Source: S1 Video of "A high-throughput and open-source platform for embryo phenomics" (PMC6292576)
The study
The authors built an open-source video microscope (OpenVIM), which films many aquatic embryos under controlled conditions, and software (EmbryoCV) that measures their size, movement, heart rate and other traits. They use them to study responses to temperature and salinity.

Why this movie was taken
It shows the kind of video OpenVIM acquires, at different time scales. Embryos of the pond snail Radix balthica, each inside its egg capsule, are filmed in two panels: 20°C (left) and 25°C (right). Illumination is dark field from an LED ring and the camera is monochrome; no stain or fluorescent marker is described. The caption says the movie combines time-lapse and real-time footage; the double arrow at top left probably marks the sped-up parts. It probably comes from the chronic temperature experiment, in which embryos were placed at the one-cell stage in artificial pond water and recorded for 30 s at 20 frames per second every hour until hatching, but the caption does not say so. No clock or scale bar is visible in the frames supplied.

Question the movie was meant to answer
How do the form, movement and physiology of the embryos change over development, and how do the two temperatures compare?

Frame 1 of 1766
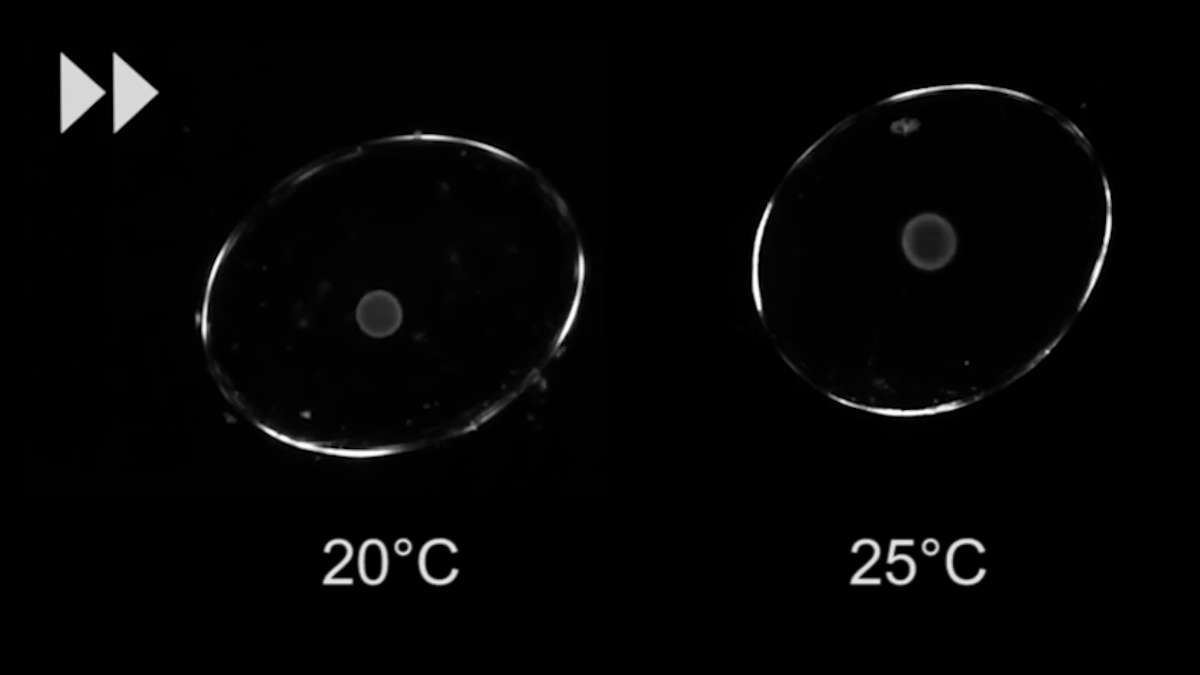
Each capsule holds one pond snail embryo, suspended in perivitelline fluid that serves as both its food store and its private pond. In pulmonate snails this fluid is rich in protein and the polysaccharide galactogen, which the embryo takes up as it grows, while the capsule membrane passes water, oxygen and ions. In related snails the egg cleaves spirally and gastrulates, then becomes a trochophore and veliger whose cilia spin it in the fluid. Shell, foot, eyes and a beating heart follow, and the juvenile finally crawls and hatches. Because warmth speeds division and metabolism, the 25°C embryo should run through this programme faster, though its stages and functions need not all accelerate equally.

Both embryos are now at the very start, probably uncleaved eggs: each is a smooth, round body with no furrow, separate blastomeres or organs, although a compact later cleavage stage cannot be excluded at this resolution. Their yolky cytoplasm scatters light, whereas the fluid is nearly clear and still fills most of the capsule, so almost all growth lies ahead. The 25°C embryo looks about a fifth wider; at this stage that reflects focus or variation between eggs rather than growth in the warmth. A single frame cannot reveal movement.

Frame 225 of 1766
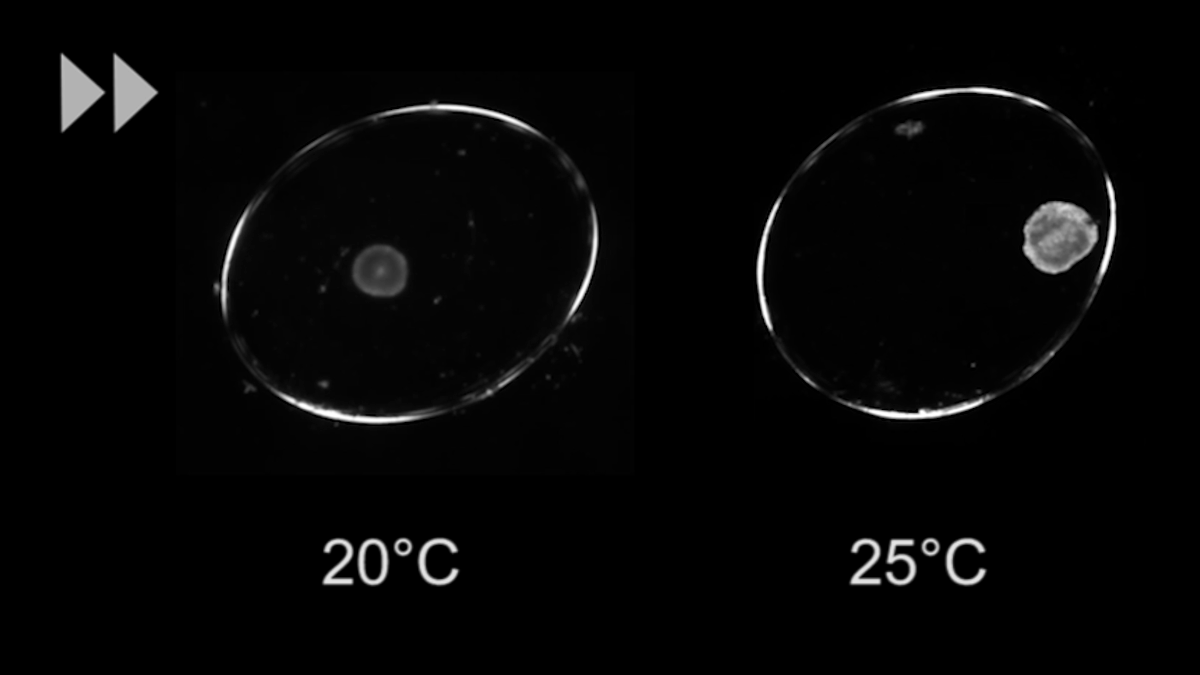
The 25°C embryo has moved from cleavage into larval life, probably as an early trochophore, while the 20°C embryo is still a compact ball. Both divide clearly into two and then four cells, but the warm egg has four cells before the cool one has cleaved at all, so the warm embryo leads from the first division. In each, the blastomeres round up after dividing and then press back together into a smooth ball. The warm embryo's early extra width disappears abruptly as its outline sharpens, so focus explains it.

The 25°C embryo then flattens into an oval with one or two small bodies, probably polar bodies, at its flatter side, which fits the start of gastrulation. It becomes angular, begins to turn and move between images when still little wider than the egg, and then tours the capsule as far as its wall, reaching about one and a half times its compact width. Such travel suggests that cilia have begun to beat, although none are resolved. Its brighter, granular tissue probably reflects larval cells taking up capsule fluid into vacuoles.

The 20°C embryo ends slightly wider and slightly angular, with a faint central spot. The warm embryo showed such spots in late cleavage and again when it became angular, so this may be a cleavage cavity or the site of gastrulation. The lag fits slower development in the cold, though this is one embryo per temperature.

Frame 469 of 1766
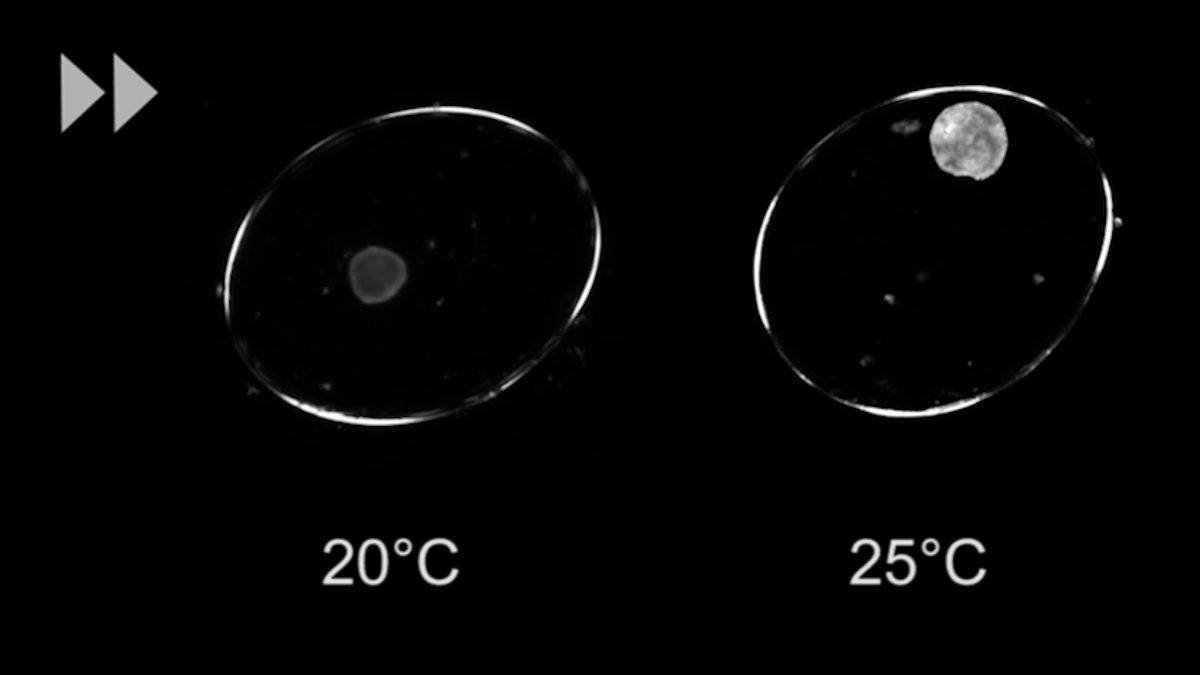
The 25°C embryo is now turning under its own power, which strengthens the case for beating cilia. It first grew by about a quarter and became evenly granular while touring the capsule, as expected of a larva filling its cells with albumen. In real-time footage a dark patch crosses its surface and a notch swings round its margin, and it drifts about half its width along the capsule wall while nearby particles stay put. Its outline stays nearly round, so ciliary drive is likelier than muscle contraction. In the pond snail *Helisoma*, this rotation stirs the capsule fluid and brings oxygen to the embryo, and serotonin receptors mediate its response to low oxygen (PMC4007640). Cilia remain unresolved here. The embryo does not grow during the real-time clip, as expected over seconds.

The 20°C embryo holds its position and orientation through the same footage, so it probably lacks effective cilia. It had already become angular and lost its central spot before the clip began, perhaps entering the reshaping, possibly gastrulation, that its warmer counterpart passed earlier. The spot's loss favours a transient cavity, although a focus change is possible.

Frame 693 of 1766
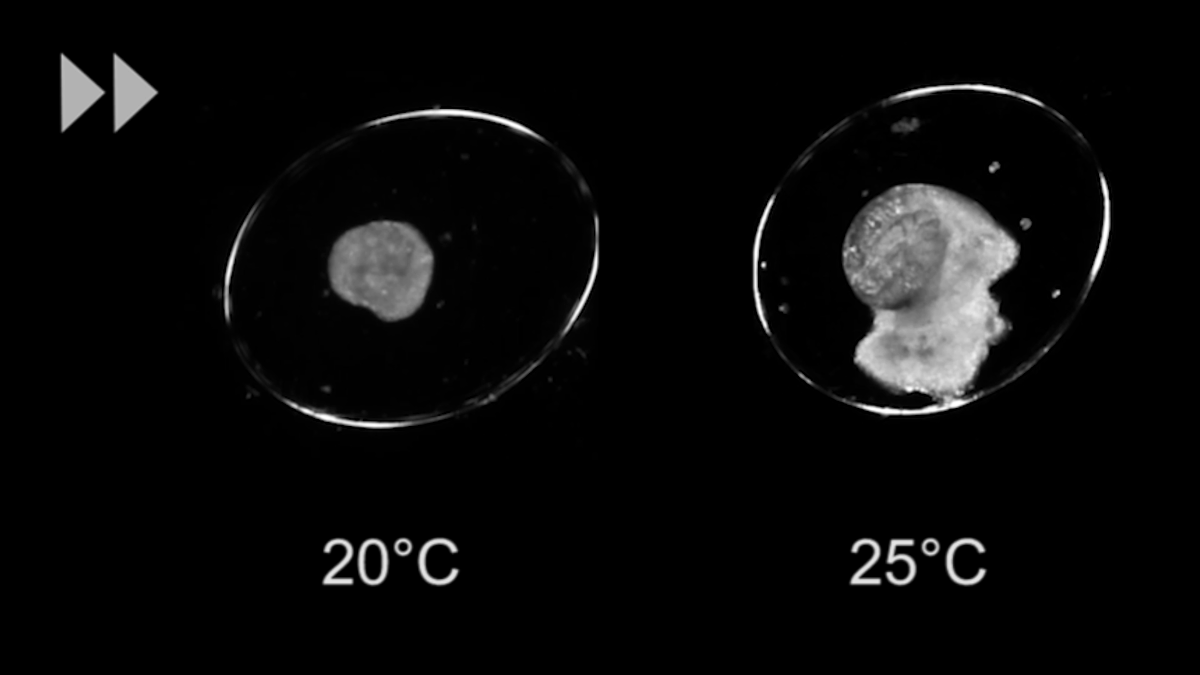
The 25°C embryo has gone from a ball-like larva to a recognisable snail, building its body from capsule fluid. It enlarged steadily to almost three times its earlier width in length. A notch came first, then a deep cleft separating a probable head-foot lobe from the visceral mass. A curved margin, probably the mantle and shell edge, now bounds a rounded, darker dome above a lobed head-foot that reaches the capsule wall. The dome's late darkening may reflect shell growth and use of stored albumen, though viewing angle contributes. Paired dark patches in the lower lobe could be eyes or mouthparts; images this far apart cannot show a heartbeat.

The 20°C embryo has begun to move. Soon after its motionless real-time clip it starts to turn and shift between images, at roughly the width its warm counterpart had in its own first movements, so its cilia have probably become effective at a similar size. It then nearly doubles in width, brightens and becomes notched, much as its counterpart did early in this interval, so it is probably now an albumen-feeding trochophore. Its excursions stay within about half its own width, whereas the warm embryo at a similar size crossed to the capsule wall, so its propulsion may be weaker.

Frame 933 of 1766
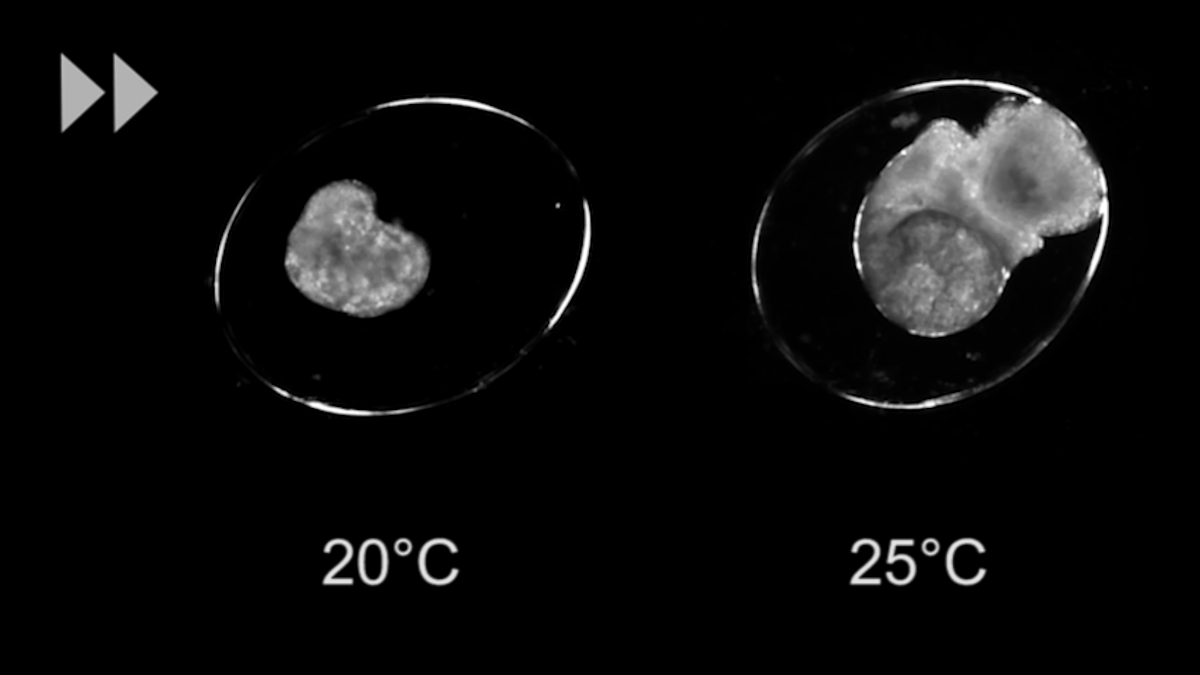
The 25°C embryo now has sense organs and probably working muscle, so it behaves like a small snail. Two compact dark spots are its pigmented eyes, which makes the earlier diffuse paired patches more likely mouthparts. In the real-time footage the whole snail rolls slowly: a second eye comes into view at the head margin while a small granular lobe on the visceral dome, perhaps the spire, slides out of sight. The head-foot also changes outline against the dome, closing one notch and opening another. The roll may be driven by cilia or by the foot gliding on the capsule wall, whereas the change of outline points to muscle contraction, with viewing angle contributing. Its eyes are hidden at the end, when it has turned to another view. Rounded lobes inside the visceral dome are probably digestive gland, packed with absorbed albumen.

The 20°C embryo has grown by about a third and deepened its notch into a cleft, probably separating head-foot from visceral mass. It now travels to the capsule wall and back more than once, but in real time it only drifts and turns slowly, without clear bending, as weak ciliary drive would produce. Such wide travel comes at about twice the size at which its counterpart first reached the wall, so the strength of propulsion and growth may not keep the same schedule.

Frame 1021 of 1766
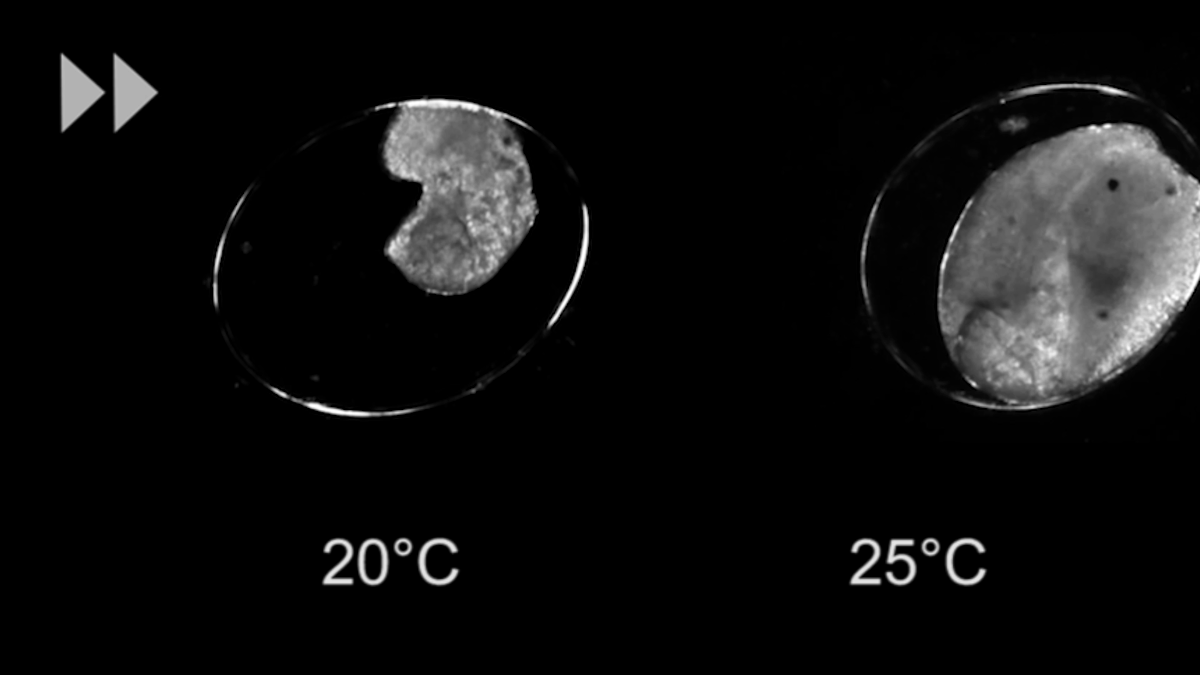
The 25°C embryo is now a nearly complete snail that keeps changing posture inside a capsule it is outgrowing. Its head-foot lies apart from the visceral dome at one moment and folds against it at another, consistent with muscular bending, though time-lapse cannot give its speed. Two eyes show clearly when it faces the camera. Smaller dark spots accompany them and become more numerous late on, perhaps early mantle pigment. Dark seams divide the dome into lobes, supporting a digestive gland. Its whole capsule shifts once and stays shifted; the snail may have pushed it, but repositioning of the capsule or view is equally possible.

The 20°C embryo now tumbles and travels widely, suggesting stronger ciliary drive than its earlier weak drifting. A darker, rounded dome emerges beside a granular lobe, probably the early visceral mass and shell. It ends roughly a third longer, partly because of viewing angle, and deeply cleft, repeating the warm embryo's head-foot separation later. A small dark spot in one lobe could be an early eye, but needs confirmation.

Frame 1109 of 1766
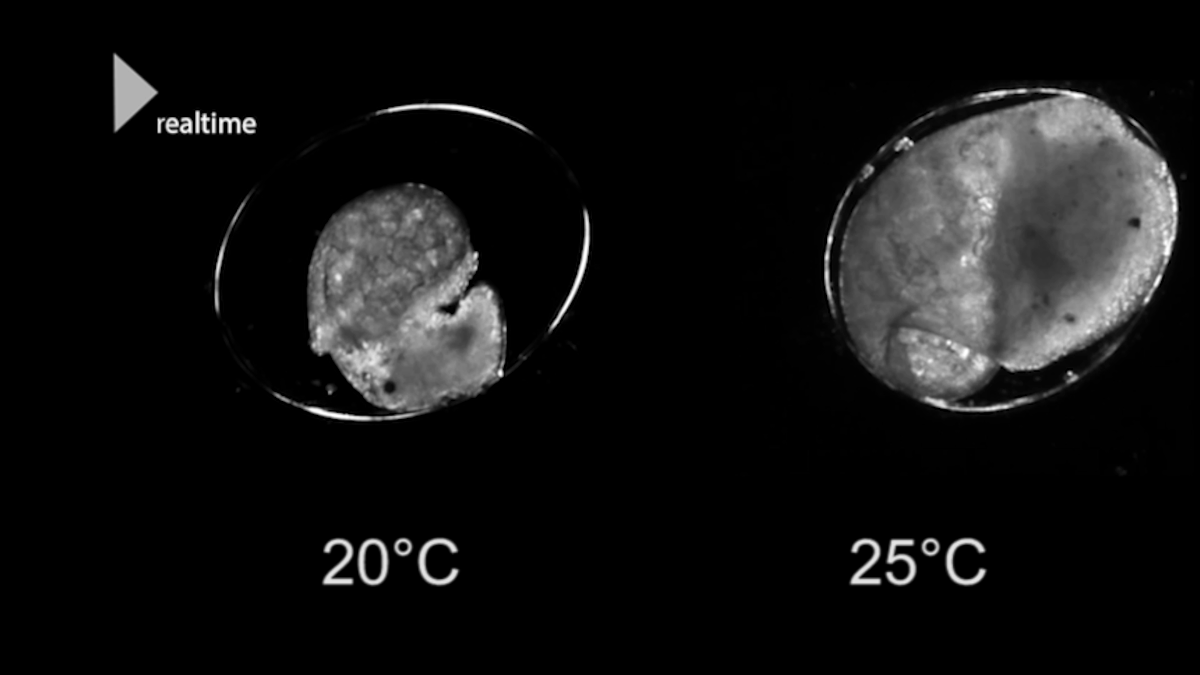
The 20°C embryo is now an eyed snail, reaching the stage its warm counterpart passed earlier. Two compact dark spots appear together in several views, confirming the possible eye noted before. Its dome rounds out and separates from the head-foot across a bright ridge, probably the mantle and shell edge, while granular lobes within suggest a digestive gland filling with albumen. It still tumbles freely, with fluid to spare, so cilia may drive much of its travel, although the changing cleft suggests that muscle is beginning to bend it.

The 25°C embryo is refining its form rather than adding major parts. A small rounded lobe set off from the larger dome is probably the spire, where the mantle coils the shell. Its foot tapers to a point and swings against the dome, indicating muscular control. Scattered small spots persist, supporting body pigment. It nearly fills the capsule in some poses, leaving little fluid to fuel growth. The capsule shifts again, so its earlier displacement was not permanent.

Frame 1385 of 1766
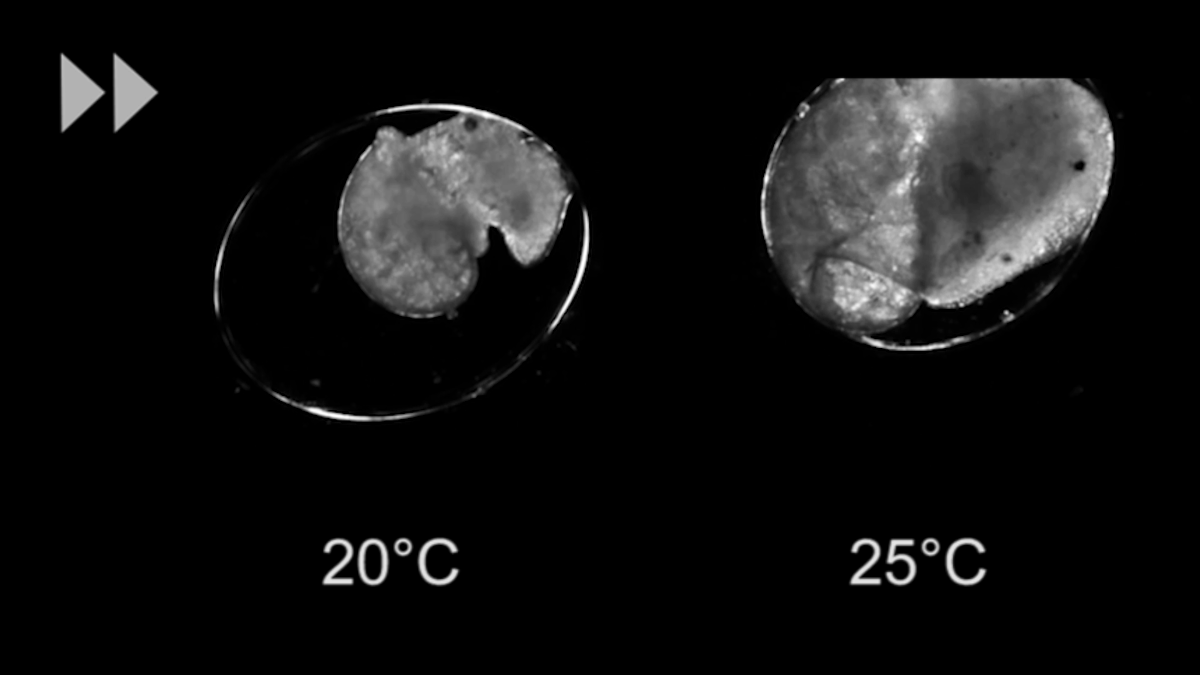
The 25°C embryo now shows a beating heart. In real time a small region between the visceral dome and its bright mantle edge darkens and lightens rhythmically, once every 15 frames and about 18 times in all, while the rest of the body stays almost still. Neighbouring patches change within each cycle, perhaps atrium and ventricle in turn. In *Radix balthica* the heart starts before the embryo changes from ciliary spinning to crawling on its muscular foot (PMC6262742), so circulation was probably running well before this crowded stage. The snail, packed against its capsule, otherwise makes small adjustments: a notch opens in its head-foot margin and the largest dark spot, possibly an eye, creeps outward while a neighbouring spot stays put, suggesting weak muscle contraction. Its capsule is then displaced with the snail's pose nearly unchanged, which favours a shift of the capsule or view over a push from inside.

The 20°C embryo rolls smoothly instead. Its head-foot stays at the capsule wall as an eye swings to the body edge and sits on a small bulge, perhaps a tentacle base, and its dome turns to bring the probable shell and mantle edge into view. Such a steady turn fits ciliary drive, with muscle perhaps reshaping the cleft. No equally clear beat stands out from its rolling body, which does not show that its heart is silent. When time-lapse resumes it lies at the opposite wall, so it still has room to travel.

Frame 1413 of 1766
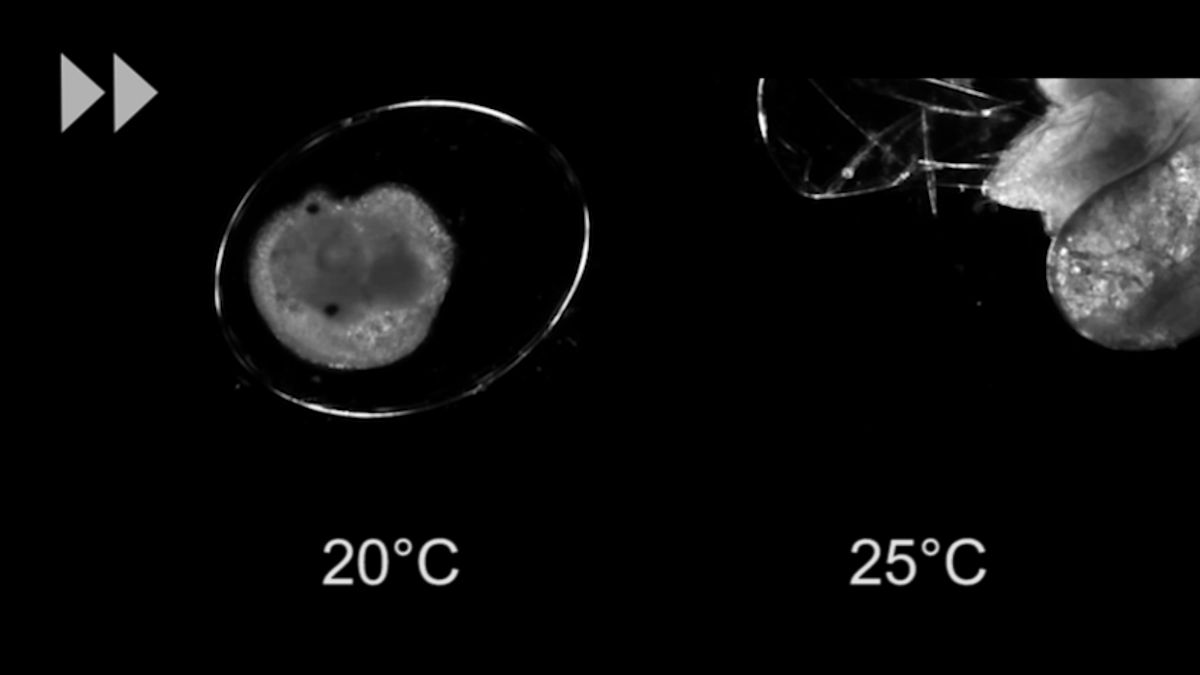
The 25°C snail has hatched, ending its dependence on the capsule fluid. It first changed pose several times while filling almost the whole capsule, so its earlier small adjustments did not mean that it was wedged in place. Just before it emerges, the lower capsule margin, smooth until then, carries loose strands and a bright knob, with the snail's body drawn away from the outer line, so the membrane was probably already torn or folding. In the next image the capsule is crumpled and empty. The snail now lies outside with its tapering foot against the wreckage and its granular, shell-covered dome beside it. In *Radix* and related snails the radula starts working as the last step before emergence (PMC10323248), so rasping is a likely cause, perhaps helped by pushing with the foot. Fine curved ridges briefly visible in the head-foot could be mouthparts or just folded skin, and the exit itself falls between images, so that mechanism is only probable here.

The 20°C embryo still tumbles in ample fluid. Views along its axis show an eye on each flank beside a small bulge, supporting tentacle bases, and a narrow waist behind the head-foot. Its final rounded shape reflects viewing angle, not regression.

